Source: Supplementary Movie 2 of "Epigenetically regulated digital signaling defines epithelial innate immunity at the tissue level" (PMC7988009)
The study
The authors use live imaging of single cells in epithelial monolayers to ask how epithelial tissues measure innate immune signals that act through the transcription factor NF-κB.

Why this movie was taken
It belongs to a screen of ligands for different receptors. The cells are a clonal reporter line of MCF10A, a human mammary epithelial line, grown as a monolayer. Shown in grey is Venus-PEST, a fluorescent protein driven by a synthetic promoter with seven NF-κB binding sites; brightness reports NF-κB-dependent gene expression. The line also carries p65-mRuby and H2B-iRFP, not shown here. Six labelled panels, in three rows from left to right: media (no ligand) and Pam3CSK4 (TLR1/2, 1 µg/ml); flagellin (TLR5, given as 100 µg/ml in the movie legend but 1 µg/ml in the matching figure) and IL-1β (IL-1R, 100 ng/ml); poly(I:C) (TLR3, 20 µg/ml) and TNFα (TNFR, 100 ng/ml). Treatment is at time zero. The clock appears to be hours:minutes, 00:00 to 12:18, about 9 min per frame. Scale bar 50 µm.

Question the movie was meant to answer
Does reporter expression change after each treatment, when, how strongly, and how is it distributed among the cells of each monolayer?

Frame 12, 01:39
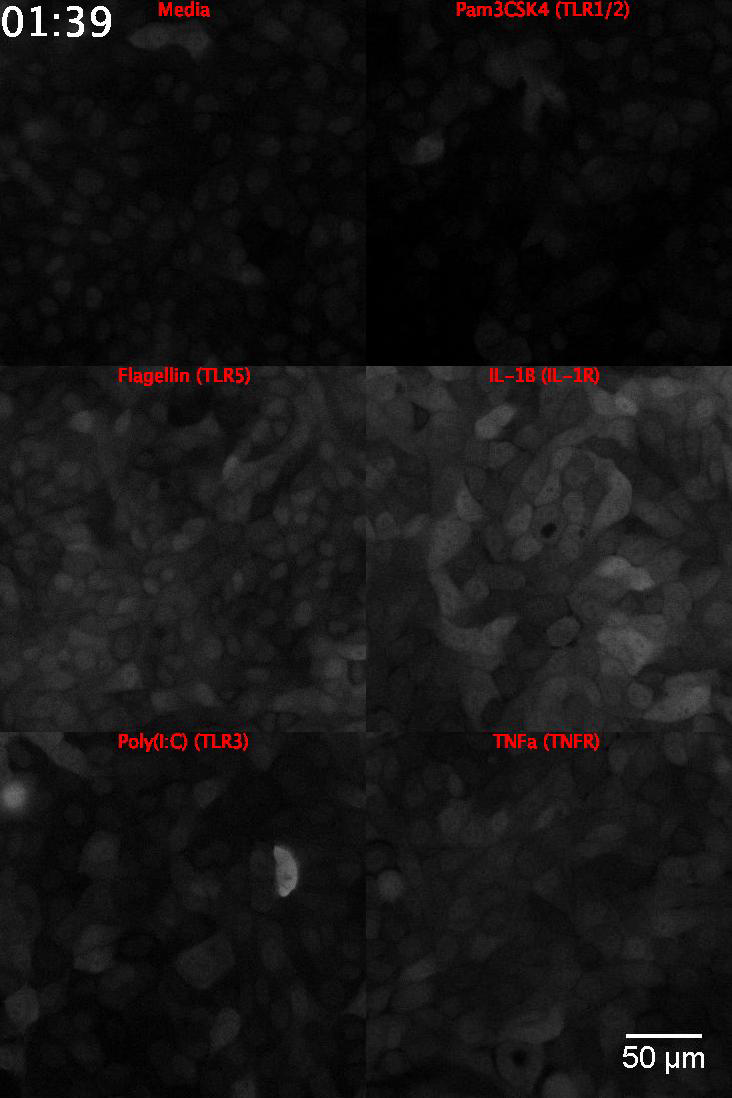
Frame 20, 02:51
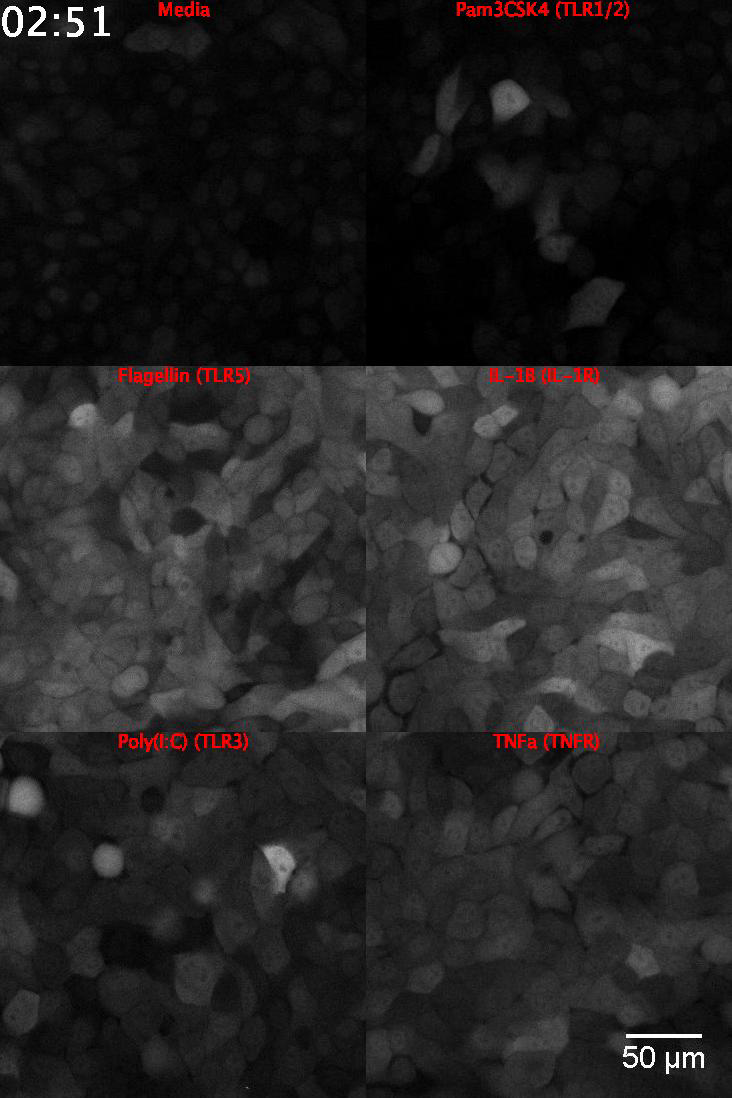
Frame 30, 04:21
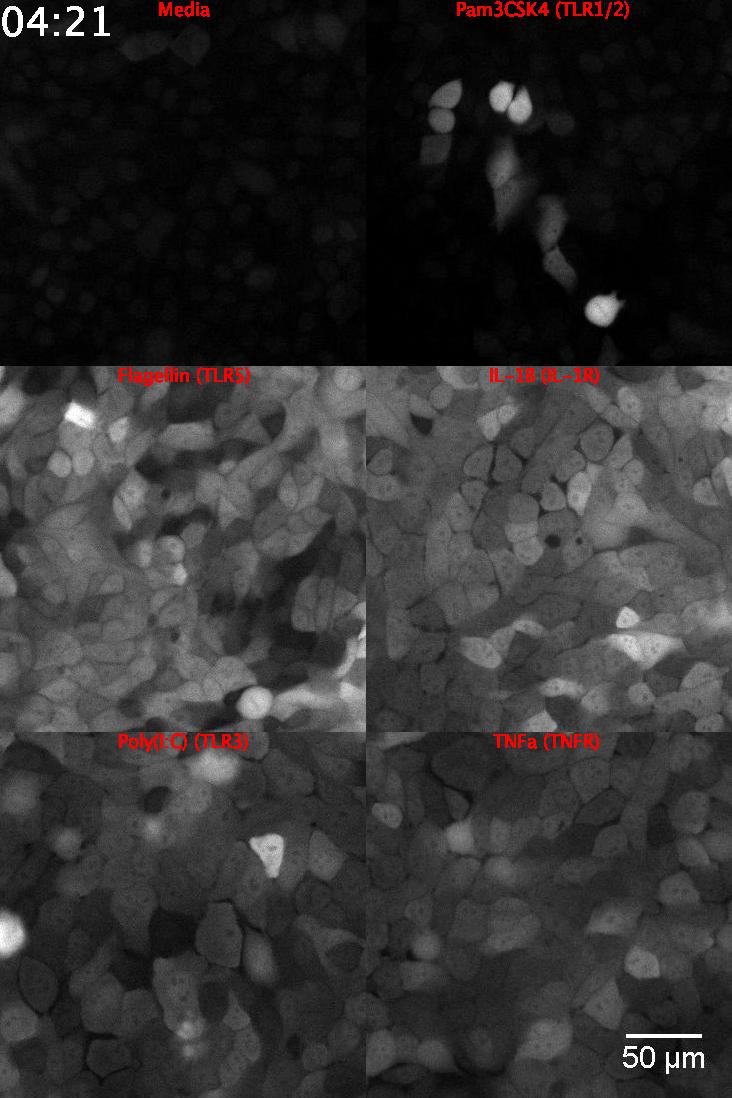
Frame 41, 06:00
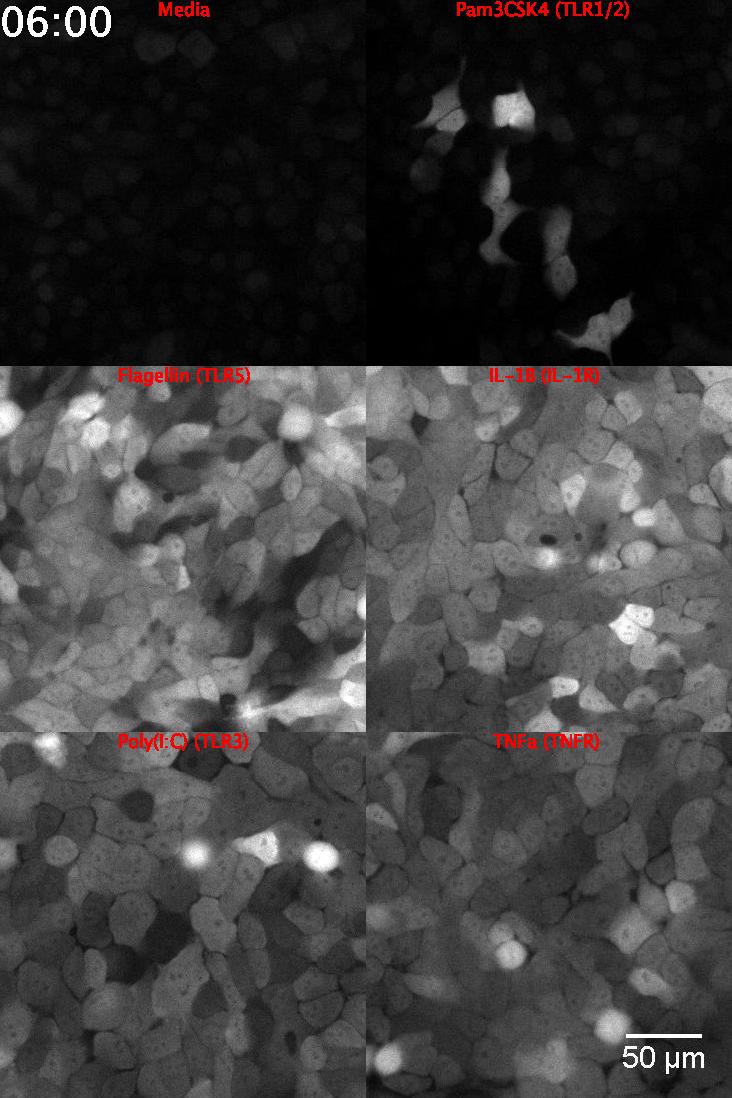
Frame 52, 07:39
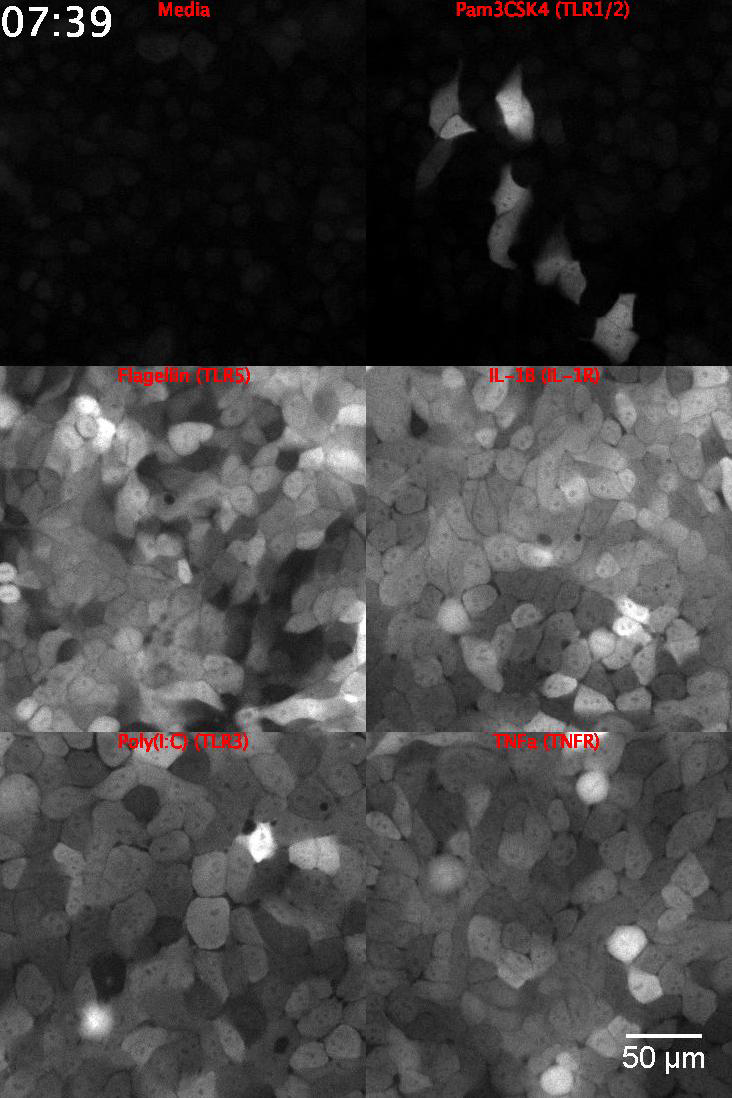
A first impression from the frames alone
Pam3CSK4 responders divide in a burst, then show no clear mitosis for hours. Seen: two responders round and split by 04:21, the low polygonal one by 04:39, and a weaker left one by 05:15. That is four divisions among about ten responders in roughly 80 minutes. No clear rounding and splitting is visible in this group over the following seven hours. Inference: unsynchronised cells would be expected to spread their divisions more evenly. The responders may be close kin with aligned cycles, or competence for TLR1/2 may favour cells in a late cell-cycle phase when ligand arrived. Either would give a concrete cause for the sparse pattern. The sample is small, so chance remains plausible.

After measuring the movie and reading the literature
Four bacterial-signal responders divide within about an hour
In one small field of breast epithelial cells given a bacterial lipopeptide, four of about eight lit-up cells divided within about an hour and none divided in the following seven hours; the timing is real, but its cause was not tested and related cells plus small-number luck remain the simplest account.

What could not be tested comes first. Kinship, cell-cycle phase at dosing and a fair division rate for non-responders all need the nuclear channel, which the movie does not show. Back-tracking to time zero failed, the untreated panel gave no usable count, and there is no second Pam3CSK4 field.

What is seen is firm. Four of about eight bright cells divide, with first daughters at frames 29, 30, 32 and 36, 04:12 to 05:15, a span of 63 minutes. No further split appears among the bright cells to 12:18. One divider was already bright when ligand arrived and rose less than twofold, so the strict count is three of seven. The later silence means little: eight of the twelve bright cells are new daughters, and only four could have broken it.

Four independent times would fall this close with p about 0.003 to 0.009, but the cluster was chosen after the fact. The source paper shows that responders are often sisters, and sisters share cycle lengths in other lineages. If the dividers were two sister pairs, p would be 0.15 to 0.24. That is generous: the low divider lies more than 140 µm from the other three, and with three independent events p is about 0.02 to 0.04.

Other ligand panels show divisions spread over frames 21 to 73, so a common wave is unlikely. The change to low-serum medium does not explain the timing alone, since other panels divide late.

One measurement goes against my reading. Responders seem to divide more than their surroundings: 4 of 8 against about 13 of roughly 120 TNFα cells, p=0.011, or 3 of 7, p=0.042; against dark neighbours, 3 of 110, the gap is wider. This would fit the idea that competence favours late-phase or cycling cells. I do not lean on it, because detection is incomplete in TNFα and poor in dark cells, the ligand differs, and relatives are not independent. Four strong responders also never divided, and the paper ties competence to bimodal TLR2 expression lasting generations. I give that reading about 8-10%.

Phase-dependent NF-κB responses to TNFα are known in HeLa cells. The paper shows this field in Fig. 1g without comment on division. My view: a true timing in one field, cause untested, most likely related cells plus luck. The authors' full-well nuclear movies could settle it.

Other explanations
1) TLR1/2 competence is commoner in cycling or late-phase cells (about 10%). For: 4 of 8 responders divided, against 13 detected divisions among about 120 TNFα cells (blob count 122-129): Fisher p=0.011; strict 3 of 7, p=0.042; against a 75-cell guess 0.05 and 0.13. Against dark Pam cells, 3 of 110, p=0.0003. These favour the rival, but detection is incomplete in TNFα, poor in dark cells, the ligand differs, and kin are not independent. Against: 4 of 8 responders, equally bright, never divided; TLR2 status persists over generations and is set by bimodal TLR2 expression, which a phase gate alone would not give.
2) Ligand or NF-κB advances mitosis (about 5%). Against: other NF-κB ligands show no burst then; half the responders did not divide. No Pam-specific test exists.
3) Change to 1% serum medium about 1.75 h before ligand lets only committed cells finish (about 5%). Against: TNFα and poly(I:C) panels still divide at frames 69-73.
4) Pure chance among unrelated cells (about 14%): p=0.003-0.009 before allowing for selection after the fact.
5) Artefact (under 1%): frame differences show no repeat or splice; daughters persist.
6) Visibility bias does not create the timing, but it prevents a fair comparison with dark cells.

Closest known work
PMC7988009 (opened): nearest. Same line and ligand; responder status passes to daughters and responders are kin. Left as new: only that 4 of about 8 responders in one field divided within 63 min, about 4-5 h after ligand.
PMC7018508 (opened): sister and cousin cycle lengths correlate in neuroblastoma and mouse ES lineages. Differs: no immune ligand.
PMC4869934 (opened): in HeLa (and a smaller SK-N-AS set) the NF-κB response to TNFα depends on cell-cycle phase, and TNFα in late G1 lengthens the cycle. Differs: graded, TNFα, not all-or-none TLR2 competence.
PMC9822260 (title and opening only): interdivision-time correlations.

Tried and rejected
Plate-wide mitotic wave: not seen in the other ligand panels. Media-panel division count: failed, the detector picked up the clock, so there is no untreated control rate. Round-object detector in dark Pam cells mostly picked up noise. Nuclei counts (media 119 to 119, Pam 118 to 129) fluctuate too much for a rate. My first denominator of 75 TNFα cells was a guess; a blob count gives 122-129, which strengthens rival 1. Kinship by back-tracking: failed, signals of a few grey levels. One detector run returned nothing.

